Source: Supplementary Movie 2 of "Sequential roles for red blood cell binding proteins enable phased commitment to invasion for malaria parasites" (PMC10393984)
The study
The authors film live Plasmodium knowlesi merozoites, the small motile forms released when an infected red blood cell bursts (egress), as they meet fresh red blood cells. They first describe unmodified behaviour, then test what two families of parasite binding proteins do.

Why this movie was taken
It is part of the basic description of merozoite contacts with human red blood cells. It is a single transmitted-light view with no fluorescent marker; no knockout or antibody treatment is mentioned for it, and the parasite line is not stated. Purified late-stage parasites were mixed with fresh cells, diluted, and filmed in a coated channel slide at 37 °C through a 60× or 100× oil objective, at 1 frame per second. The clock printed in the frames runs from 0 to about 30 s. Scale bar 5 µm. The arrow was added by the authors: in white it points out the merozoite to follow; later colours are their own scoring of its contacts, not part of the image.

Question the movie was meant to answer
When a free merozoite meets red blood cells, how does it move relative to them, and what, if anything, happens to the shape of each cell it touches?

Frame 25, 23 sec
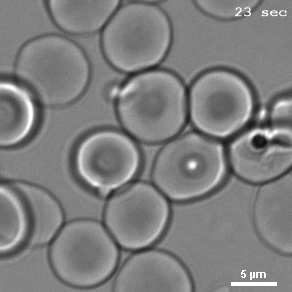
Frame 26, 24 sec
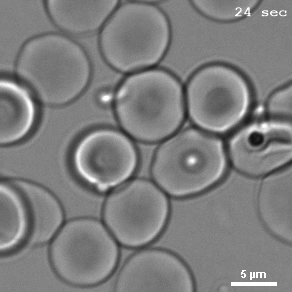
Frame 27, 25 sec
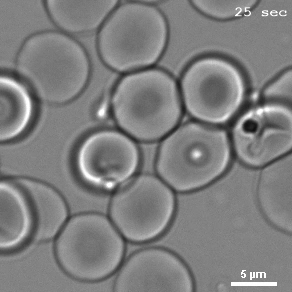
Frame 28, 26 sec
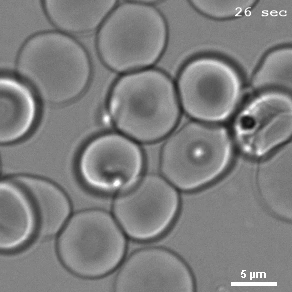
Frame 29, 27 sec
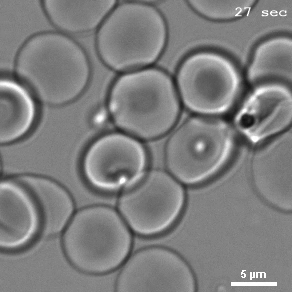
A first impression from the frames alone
A rim-attached body moves inward as a hooked fold, then an open notch, forms in its host: possible early entry instead of repeated pulling. Frames: a small body protrudes beyond this cell's rim from about frame 16. It then shifts inward at frames 27-28 while a dark hook deepens beside it, and by frames 31-32 the hook is an open, lipped notch. The cell was strongly folded at frames 1-11 and smooth from about frame 12, so the order is folding, about 13-15 s of quiet, then a local invagination at the attachment point. Knowledge: in other work on malaria merozoites, early host deformation is followed by a quieter attached phase and then entry. Inference: the notes read the second fold as renewed pulling, but inward movement at one fixed point fits the start of side-on entry at least as well. Seen in profile, it would be a clearer invasion candidate than the end-on parasite. Cell tilt and overlap with the cell below remain alternatives.

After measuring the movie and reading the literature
A second parasite probably enters its red cell
A malaria parasite the authors did not mark creases a red cell, rests on its edge and shrinks from view outside it before the cell dents at that spot; the simplest reading is a normal invasion, though the film ends too early to prove entry.

What could not be tested comes first. The film stops at 30 s with no membrane or parasite marker, so entry is not proved; folds in cells without entry were not counted; and Movie 3 shows an entry with no immediate fold in the frames sampled.

While the authors' arrow follows one merozoite, a second, unmarked one lies in a deep crease of the lower-left red cell from frame 1. It reaches the lower rim, the crease goes at frame 12, and by frame 16 it stands out from the edge. The first reader saw the body from frame 16 and its inward move at frames 27-28. Measured from the fitted host outline, its outside part is 1.4 um at frame 17, holds near 1.1-1.2 um to frame 21, then falls to 0.4 um at frame 26. A hook starts at frames 26-27 and deepens, with a bright spot up to 11 pixels inside the outline.

So most of the outside length is lost before the fold. That favours a late stage of entry over the first reader's early stage. The order was measured in 3 of 4 entries followed: this cell, Movie 1 and the lower cell of Movie 5's untreated half, which matches the cell the authors star as re-orienting for entry in Fig. 3a. The Movie 5 case is weakened by another merozoite touching the cell just before it buckles; without it the count is 2 of 4.

Several measurements do not fit neatly. The loss takes 5-10 s, against 18.2 s for internalisation in the paper. The hook begins while a little of the body is still outside. The bright spot swings sideways by about 20 degrees and back, so it may be the lip of a fold, and a still-external parasite pulling again is possible. The outline fit omits the lower rim, so tilt is weakened, not excluded. The tracked merozoite also nears this host's upper rim as the fold forms.

My reading is an invasion in progress (about 70%), with the fold late in or just after entry (about 55%). The cause of the fold is untested.

The stages are described by the source paper, though not for this cell in what I read. The nearest paper, lattice light-sheet work on P. falciparum, reports that echinocyte change begins immediately after invasion; an earlier study puts the spiky phase 30-70 s later. Only the local dent in P. knowlesi, seen in a few cells, is left as possibly new.

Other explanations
(a) Fold as the start of entry (first reader): about 15%. For: it is at the attachment site, and withdrawal from frame 17 is shorter than a usual entry. Against: about 70% of the outside length is lost before it. (b) Renewed pulling by a parasite still outside: about 15%. For: the sideways spot movement, and repeated deformation in the anti-DARC half of Movie 6 as sampled. Against: the earlier loss of outside length. (c) Tilt or refocus carrying the body over or under the rim: about 12%. For: radius and rim brightness change at frames 13-16, the protrusion loses contrast at 22-24, and the cell overlaps its neighbour. Against: fitted radius constant in 16-32, but that fit leaves out the lower rim, so it only weakens this rival. (d) An outside push: about 3%. The tracked merozoite comes close to the upper rim of this host at frames 27-32, just as the fold forms, and a clump drifts in at upper right; the fold is on the opposite, lower rim at the attached body.

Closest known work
Nearest: PMC8206130 (opened, selected passages; P. falciparum, lattice light-sheet): deformation, internalisation and sealing, and change toward an echinocyte beginning immediately after invasion. It differs in species, membrane label and 3D; what is left here is only the look of a local dent in transmitted light in P. knowlesi. PMC3515438 (opened, selected passages; P. yoelii, P. falciparum): deformation, resting, invasion, then spiky phase 30-70 s after internalisation, so later than this dent. PMC10393984 (source, opened): same species and stages, cell not described. PMC6033891 (opened): only a Methods passage matched. PMC7723409 (abstract only): sealing at invasion.

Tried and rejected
Ellipse fit locked onto the gap between cells, replaced by a check. Automatic extent after frame 26 picks up the lower cell's edge (values 6.9-10.1 px) and is not used. Movie 1 fit fails before frame 121. In Movie 5 the extent hits its 23 px ceiling in many frames, including 127, 130 and 131 after the body is lost, and the fit slips at 126; the strips were read by eye. Two further Movie 5 cells and one in Movie 4 suggest the same order but their outside bodies were not measured, so they are not counted. My first draft called the shortening steady and the late stage 70% likely; the plateau and counts do not support that.

